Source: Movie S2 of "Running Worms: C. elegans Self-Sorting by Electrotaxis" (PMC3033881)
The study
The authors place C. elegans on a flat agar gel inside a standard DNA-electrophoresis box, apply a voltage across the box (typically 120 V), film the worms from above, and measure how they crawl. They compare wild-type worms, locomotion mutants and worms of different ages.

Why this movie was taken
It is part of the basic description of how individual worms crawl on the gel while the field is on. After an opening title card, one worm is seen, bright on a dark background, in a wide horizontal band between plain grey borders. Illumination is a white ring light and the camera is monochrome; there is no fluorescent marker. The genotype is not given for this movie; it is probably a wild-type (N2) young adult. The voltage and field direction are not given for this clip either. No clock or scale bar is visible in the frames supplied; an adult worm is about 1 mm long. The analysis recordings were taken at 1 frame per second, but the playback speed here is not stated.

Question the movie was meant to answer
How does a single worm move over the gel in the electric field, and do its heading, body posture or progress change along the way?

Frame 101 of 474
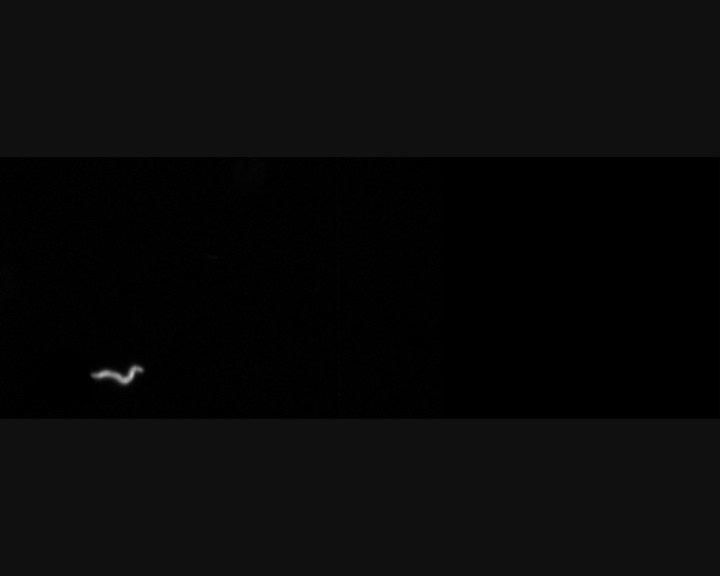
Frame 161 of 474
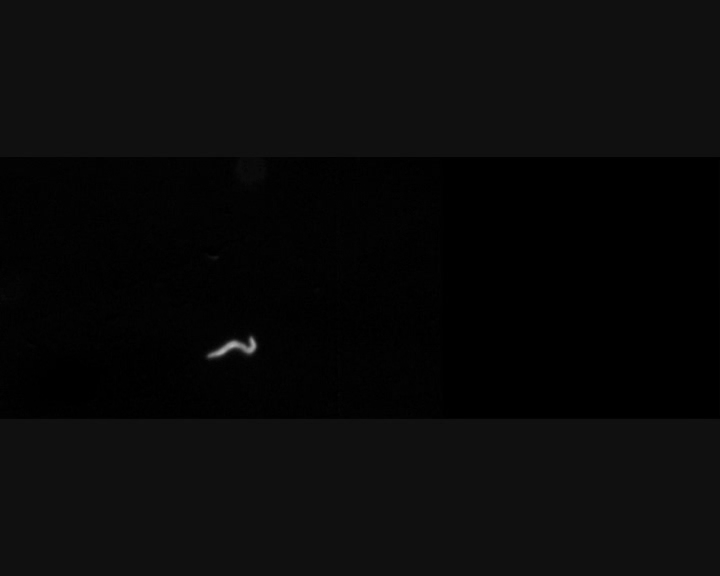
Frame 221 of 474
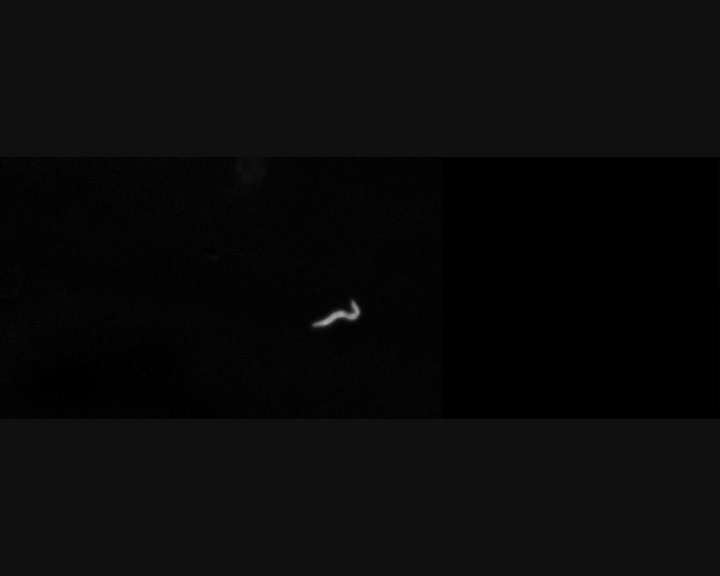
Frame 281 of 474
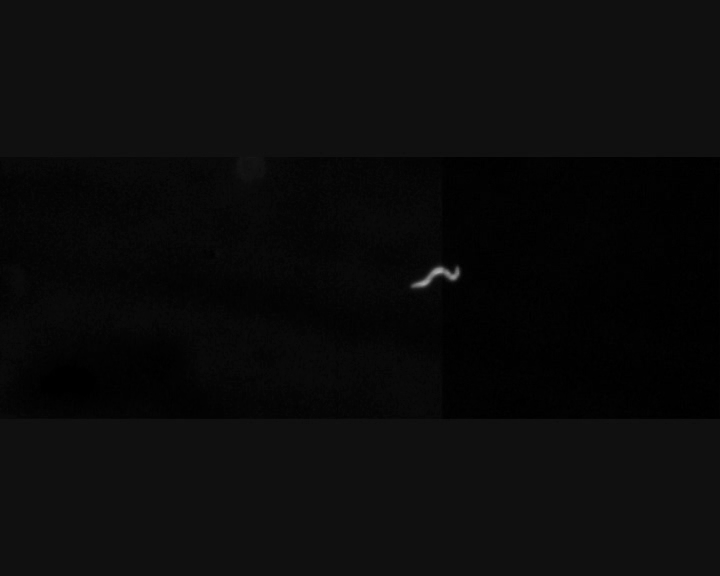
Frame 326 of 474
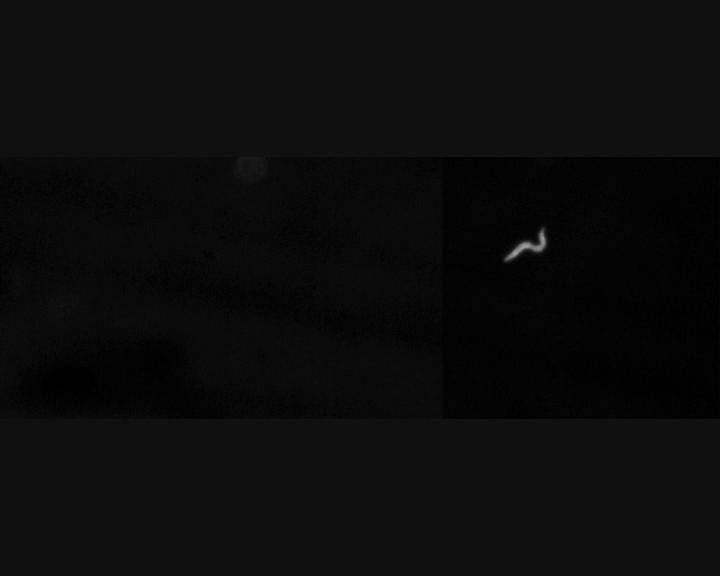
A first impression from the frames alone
The forward gait switches from anterior-dominated, with a nearly straight posterior, to whole-body bending and about twice the speed after the reversal and fold. Seen: through the first run (for example 122, 136, 176, 203, 244) the trailing half is almost straight while the leading part hooks deeply. During the reversal (376-406) and the final run (460, 474) bends are deep along much more of the body. The notes measure a period of about 7 frames instead of 10-11 and about twice the forward speed. Since the same muscles bend deeply in reverse and then forward again, the weak posterior wave of the first run is not fixed paralysis or damage. Established: B-class motor neurons use proprioceptive coupling to pass forward bends tailward, and A-class motor neurons drive backward bends. Inference: the first run may be a throttled forward state in which the posterior is weakly recruited, possibly by the field or by low arousal, and the backward episode may have reset it. A change in gel wetness or temperature is an alternative, although the slow gait persisted through 326 and the posterior already bent deeply soon after the reversal began.

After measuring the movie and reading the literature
One worm's rear bends more after a reversal
In one worm, on one occasion, slow crawling with a nearly straight rear half was followed, after a pause, a reversal and a series of deep folds, by crawling almost twice as fast with much deeper rear bends.

First the limits. This is one event in one worm. The only other worm that could be measured around a fold (Movie S3) showed no such switch, though roughly. The tests for cause (repeated and triggered reversals, field on and off, motor-neuron imaging) cannot be run here, and head-tail identity could not be followed through the coils.

What is seen is clear. A crawling worm makes a bend near the head and passes it down the body. In the first run the bend is deep near the leading end (about 7 rad per body length) and shallow in the rear (1.5-2.2), ratio 0.20-0.31; 20 of 20 short windows lie at 0.18-0.38. The wave still reaches the rear at the same rhythm, so the rear is shallow, not still.

The worm then holds its leading end coiled (350-363), backs with bends equally deep front and rear (366-378, ratio 1.09), passes through several folds, and moves off to the right again. In the final run the rear bend is 3.9, ratio 0.63, in 3 of 3 windows at 0.58-0.66. Rhythm is about 1.5 times quicker, stride about 1.25 times longer, speed about 1.9 times higher. Frame repetition is uniform, and the ratio survives threshold and blur changes. Only about four undulations follow, so persistence is unknown, and 'whole-body' overstates a rear that still bends less than the front.

My best guess is a change of motor state or arousal, about 50%. That the backward bout reset the circuit is untested. Against it: spontaneous reversals do not change forward speed in published data, while tap-evoked escapes raise it for about three minutes (PMC8932558); S3 did not switch; and the ratio had crept to 0.38 just before the pause. An earlier coiled pause without reversal, at 256-261, left the slow gait unchanged, which is a single case. A surface change (20%), an unseen stimulus (15%) and a head-tail swap (12%) remain. For the swap, the final run's speed and period resemble the backward phase, but its bend decay and wavelength are nearer to forward.

The source paper reports the rare omega-like reorientation and centre-of-mass speeds. I found no comparison of posture or rhythm before and after in the text or in Figures 1 and 2; Figures 3-5 concern mutants, ageing and sorting by their legends. Faster running after escape is known. What is left is a modest new detail: in this worm the speed-up came with doubled rear bending.

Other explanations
1. Gel or surface change: about 20%. For: the paper says gel humidity affects speed; the final run goes on to new ground. Against: one gait over about 450 px, and the final run starts near x 540-560 where the slow gait had just been used. Not testable further.
2. Field or other unseen stimulus change near 350: about 15%. Voltage of the clip is not given. Against: speed was unaffected from 100 to 250 V, and the worm resumes a similar rightward course.
3. Head-tail swap, one run being tail-first: about 12%. Identity is lost in the coils. Width and brightness did not separate the ends. A shape classifier scored the final leading end as head in 71-88% of frames, but only 25-38% correct on the known reversal, so it may follow direction of travel and not anatomy. In speed (6.4 against 7.1 px/uf) and period (4.3 against 4.0 uf) the final run is close to the backward phase, which counts against me; its amplitude decay (0.63) and wavelength (0.75 against 0.93 BL backward) are nearer to forward.
4. Midline, blur or sampling artefact: under 3%.
5. Spontaneous drift of state merely coincident with the reversal: included in the 50% and not separable with one event.

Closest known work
Nearest: PMC8932558 (passages opened). Same: faster forward running after a reversal-turn escape, about 3 min. Differs: tap stimulus; spontaneous reversals gave no speed change; no posterior recruitment in the passages read. Left as new: one worm in which the rise in speed went with a doubling of posterior bend depth.
PMC10550322 (passages opened): AC stimulation raises speed 2-3 fold with rapid body bends; differs in AC onset and no reversal trigger.
PMC13347130 (one passage opened): protocol for the same AC response; says it reads speed and may not capture posture.
PMC5780042 (passages opened): head and tail undulation can be decoupled; posterior B neurons couple bends tailward; uses optogenetics and lesions.
PMC4880447 (passages opened): graded undulation and turning modes; not a posterior-weak gait.
PMC4801214 (passages opened): DC electrotaxis speed and pirouettes; no posture result in passages found.
Not opened, search openings only: PMC5780044, PMC7986531. No search returned a spontaneous posterior-weak forward gait reversed by a backward bout, but the search covers titles and abstracts only.

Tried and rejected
Splice/duplicate test: uniform. Threshold and blur tests: ratio stable. S3 before/after: no switch, rough. Head/tail identity by width and brightness, by classifier and by eye through coils 380-430: all inconclusive. Slip: sideways motion rises in the final run at every position measured (for example 0.75 to 1.32 px/uf at mid-body and 0.35 to 0.97 near the tail) as forward motion also doubles; this gives no clear evidence of reduced slip, and sampling is too coarse to decide. Real seconds cannot be fixed from this file, so only ratios are used.

